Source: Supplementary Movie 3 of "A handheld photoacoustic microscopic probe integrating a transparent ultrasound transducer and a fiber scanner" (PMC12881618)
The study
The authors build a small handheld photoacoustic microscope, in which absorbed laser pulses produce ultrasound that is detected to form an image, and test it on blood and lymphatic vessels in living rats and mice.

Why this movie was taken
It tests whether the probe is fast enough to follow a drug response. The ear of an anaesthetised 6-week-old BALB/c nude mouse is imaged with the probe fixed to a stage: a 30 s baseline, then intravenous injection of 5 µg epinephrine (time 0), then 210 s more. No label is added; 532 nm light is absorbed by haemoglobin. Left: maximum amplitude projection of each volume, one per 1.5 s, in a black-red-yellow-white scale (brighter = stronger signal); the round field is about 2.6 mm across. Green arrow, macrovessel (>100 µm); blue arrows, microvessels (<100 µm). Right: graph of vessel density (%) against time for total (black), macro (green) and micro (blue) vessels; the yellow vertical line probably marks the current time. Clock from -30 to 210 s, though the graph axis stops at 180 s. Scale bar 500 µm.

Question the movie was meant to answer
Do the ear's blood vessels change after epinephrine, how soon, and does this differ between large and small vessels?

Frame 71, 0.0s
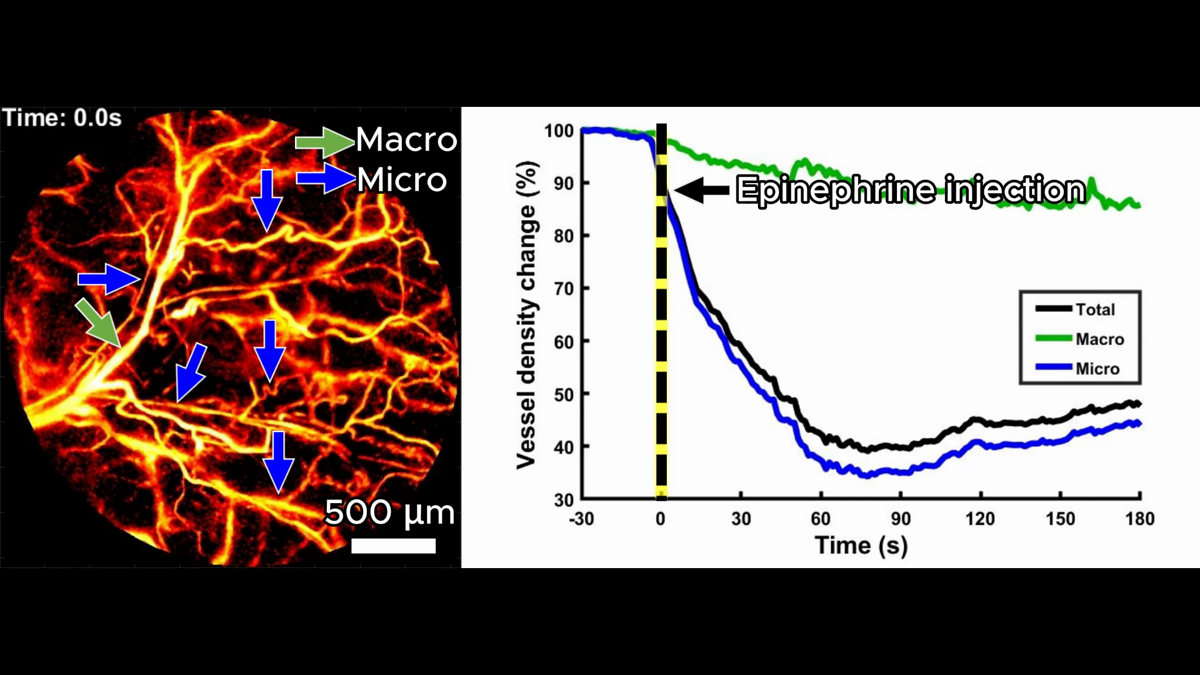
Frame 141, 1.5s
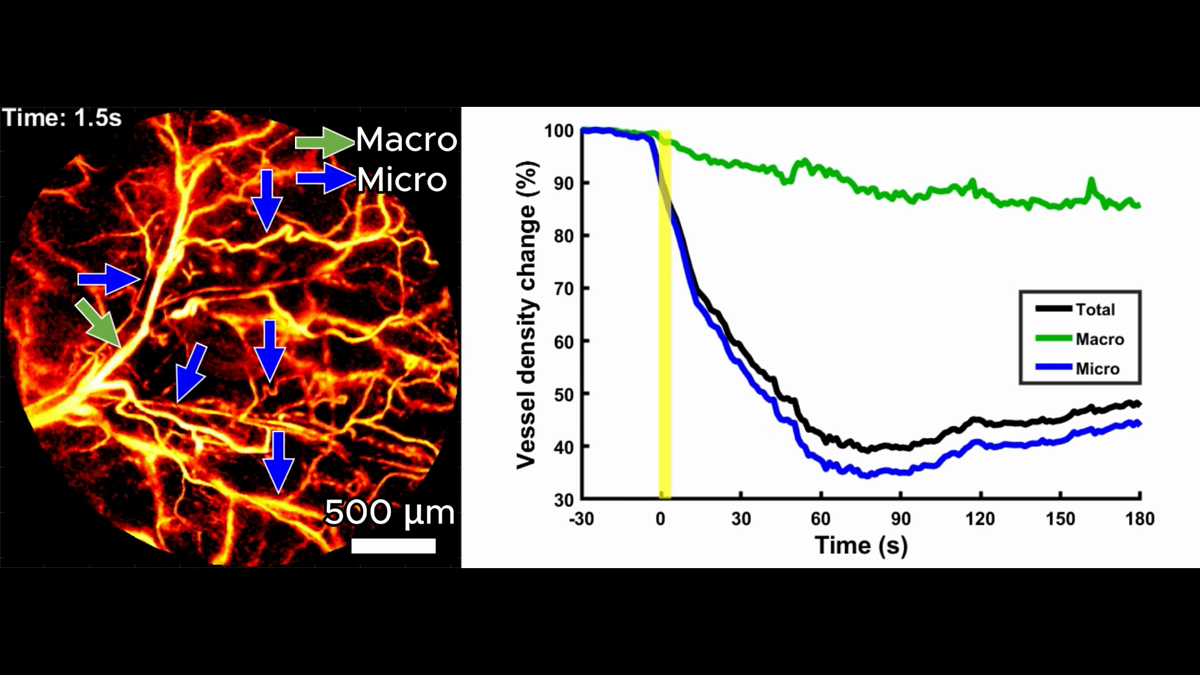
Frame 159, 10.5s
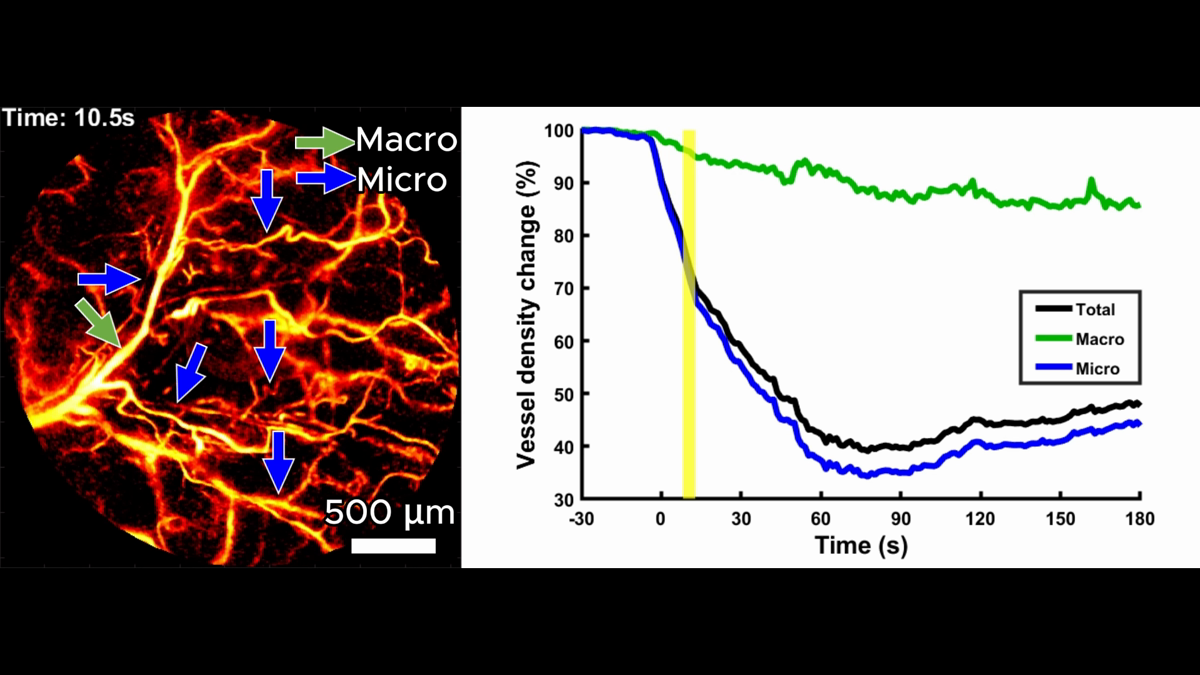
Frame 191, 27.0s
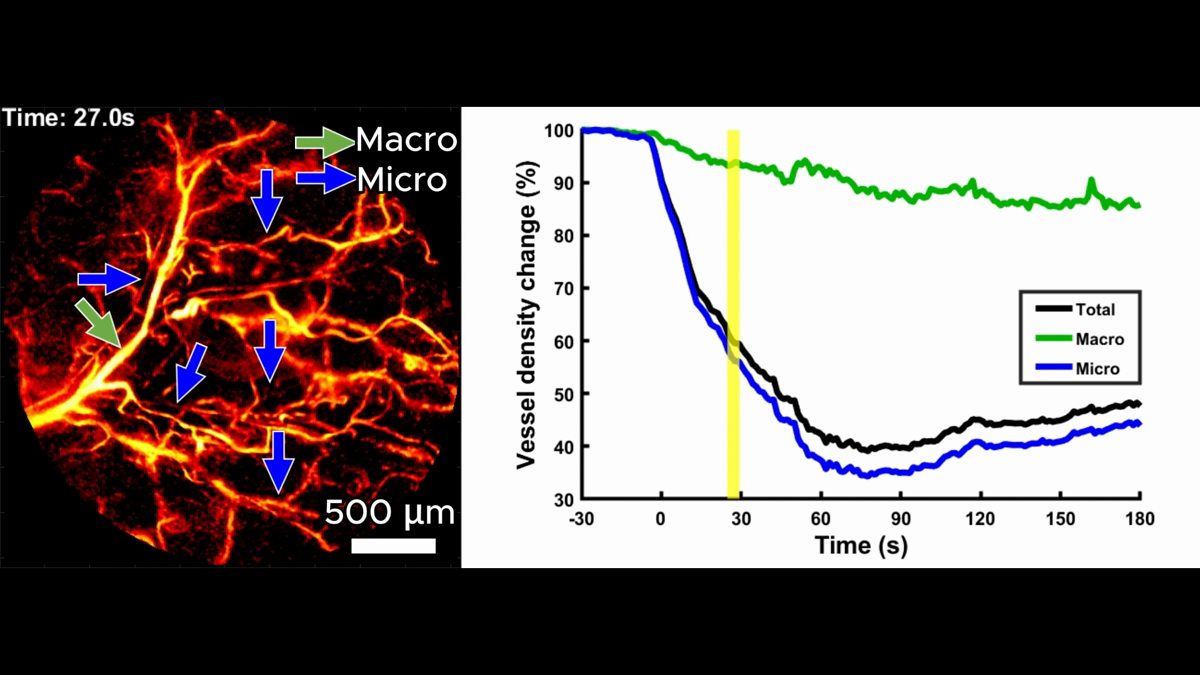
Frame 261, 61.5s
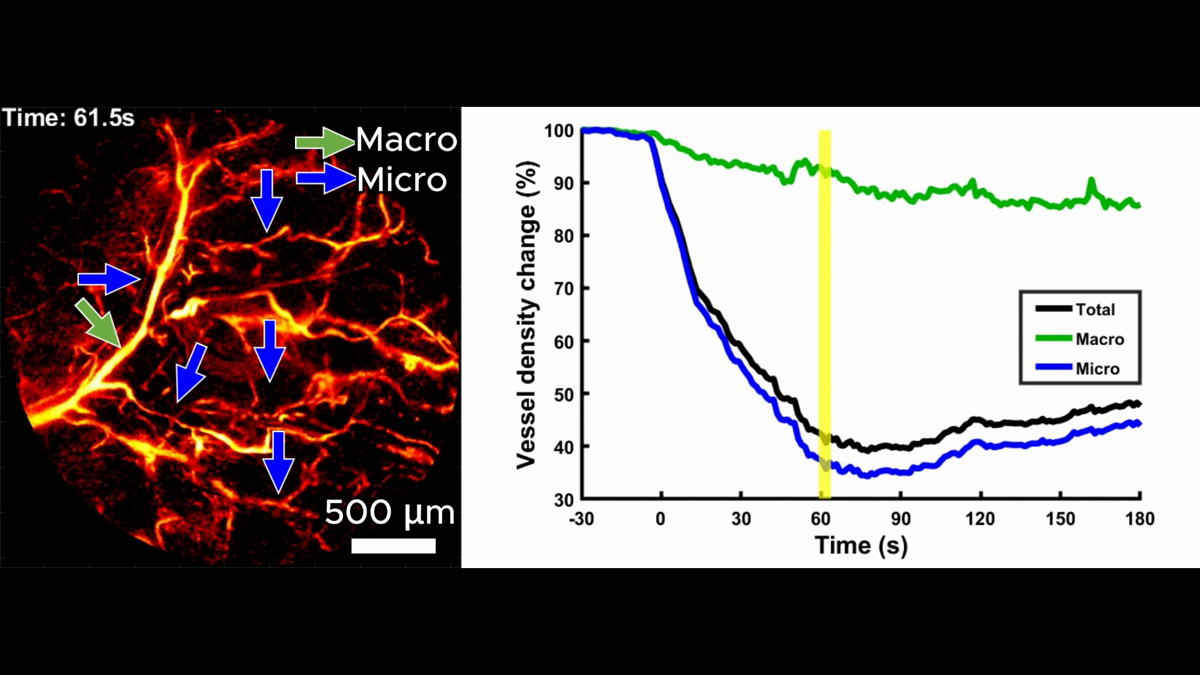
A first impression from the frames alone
Timing of emptying and refilling divides vessels of similar width into two classes. Seen: straight vessels empty first (from -3 s, broken by 4.5-6 s), while the equally thin marked winding branch is still full at 6 s and fades from about 9 s. Straight vessels also become continuous again first (from about 80 s), and the winding ones refill late and in patches. Inference: the classes are probably arteries and veins, so a single-wavelength, label-free movie could separate them by drug response. The study's macro/micro split by diameter mixes the two classes and hides opposite changes.

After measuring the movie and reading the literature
Epinephrine empties a few straight ear vessels first
In one mouse ear, 8 of 82 measured vessel segments, mostly from three straight vessels that are probably small arteries, lost much of their blood signal within about six seconds of epinephrine and all 8 were refilling at about two minutes, when only 19 of the other 74 were.

Two limits come first. No test of vessel identity (oxygen, flow direction or muscle stain) can be run on this movie. And the first reader's own test, whether onset times form two clusters, came out against the claim at three of four thresholds.

What is seen is narrower but clear. Subtracting the volumes at 3-6 s from baseline leaves a sparse set of smooth, straight vessels; a baseline control is blank. Eight of 82 segments fall below 0.72 of baseline then. Seven of the eight belong to three vessels, so this is few independent vessels in one animal. The six traced early pieces are at 0.22-0.58 by 4.5 s, while the marked winding branch is at 0.97 and passes below 0.9 only at 9 s. Size alone does not explain it: 19 of 19 other segments of matched width keep at least 0.83. Drift in that window is under one pixel. Without epinephrine, 1 of 39 segments is that low.

Refilling follows the same order. Between about 75 and 120 s, 8 of 8 early segments rise. Among 74 others, 33 fall, 31 stay flat and 10 rise, using a change of 0.05; among 29 others that had sunk as low, only 3 rise by more than 0.1, against 8 of 8. So the pooled curve near its floor mixes refilling with fading vessels, as the reader suspected. Exceptions exist: far branches of the early vessels recover poorly, and the straight late vessel S1 regains well.

Straight against winding is the wrong division: several straight vessels respond late, and path shape does not differ. Outside the early group, response is graded and partly follows width. The best reading is a few probable arteries that close first, with everything else mixed. Beading during loss fits local contraction, but narrowing was not measured, and why the others fade is untested.

The paper holds part of this. It says arterioles contract more than venules, and Fig. 5c,d plots one early vessel vanishing by 4.5 s, but presents it as a capillary response. Its loss profile is about 21 um wide and it runs beside the widest vessel. Fig. S12 places the early vessels and nearly all others in one mask.

That arteries react first to epinephrine is ordinary. The nearest opened work followed arteries and veins separately after nitroprusside in brain, using oxygen maps. What is left as new is a map of first-emptying, first-refilling vessels from one wavelength, in one ear.

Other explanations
1. A continuum of sensitivity rather than two classes. For: one-component onset times at 3 of 4 thresholds; early loss and regain correlate within the other 74 (rho -0.45). Against: residual at 3-6 s is strongly non-single, and at the 0.7 level no other segment falls before 6 s. About 35% as the better description.
2. Diameter (the paper's split). For: early segments are narrower. Against: 19 of 19 width-matched others stay at 0.83 or more. Under 10% as sole cause.
3. Depth, focus or motion. Shifts are below 1 px in the early window and neighbours are unchanged. Under 3% for early loss; late values are less safe because of the jump near 60-69 s.
4. Display scaling. Saturated large vessels can hide a fall, so their stability is an upper limit on the true signal kept. Early and other segments start equally bright (0.60, 0.61). Under 5%.
5. Capillaries, as the paper words its example. Against: loss-image widths 21-34 um and traced lengths 0.2-1.3 mm. About 3%.
6. Early-closing veins. Not excluded without oxygen or flow; against, pairing with a wider stable vessel and first refilling. About 10%.
7. Late loss by active venous constriction instead of drainage: about 40%, not separable.

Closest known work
Nearest opened: PMC9110749 (passages), two-wavelength photoacoustic imaging of mouse brain with separate artery and vein diameter courses after nitroprusside; arterial dilation outlasted venous. Same: different drug kinetics in arteries and veins. Differs: brain, a dilator, identity from oxygen maps.
PMC12881618 (opened): source; one early vessel plotted.
PMC9951467 (opened passages): photoacoustic steroid vasoconstriction in mouse thigh; capillaries constrict, large artery-vein pairs do not.
PMC1550934 (opened passages): noradrenaline narrows hamster window arterioles (A0 by 31%); no venule timing found in the passages read.
PMC4188025 (opened passages): fast calcium-driven constriction of mouse ear arterioles, attributed to noradrenaline.
PMC7865712 (opened passages): mouse-ear photoacoustic drug monitoring; cites Liu 2013 on noradrenaline and single cerebral vessels, not opened and possibly closer.
Left as new: a map, from one wavelength and one ear, of which vessels empty first and refill first. Ten searches of open titles and abstracts found no match.

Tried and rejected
Two onset-time clusters: not supported at 3 of 4 thresholds. Straightness as divider: rejected. First registration was dominated by fixed overlays, replaced; the unregistered regain map was discarded. An arterial rebound at 9-15 s appeared in 5 of 8 early segments, too variable to claim. Half-width narrowing: not shown. Movie 4 control failed for memory, redone; its later windows are unregistered and unused. The A1 width of 82 um in a check includes the neighbouring vein; 21 um from the loss image is used. An apparent gap in residuals at 0.45-0.60 among 106 segments is not used as evidence because segments share vessels.

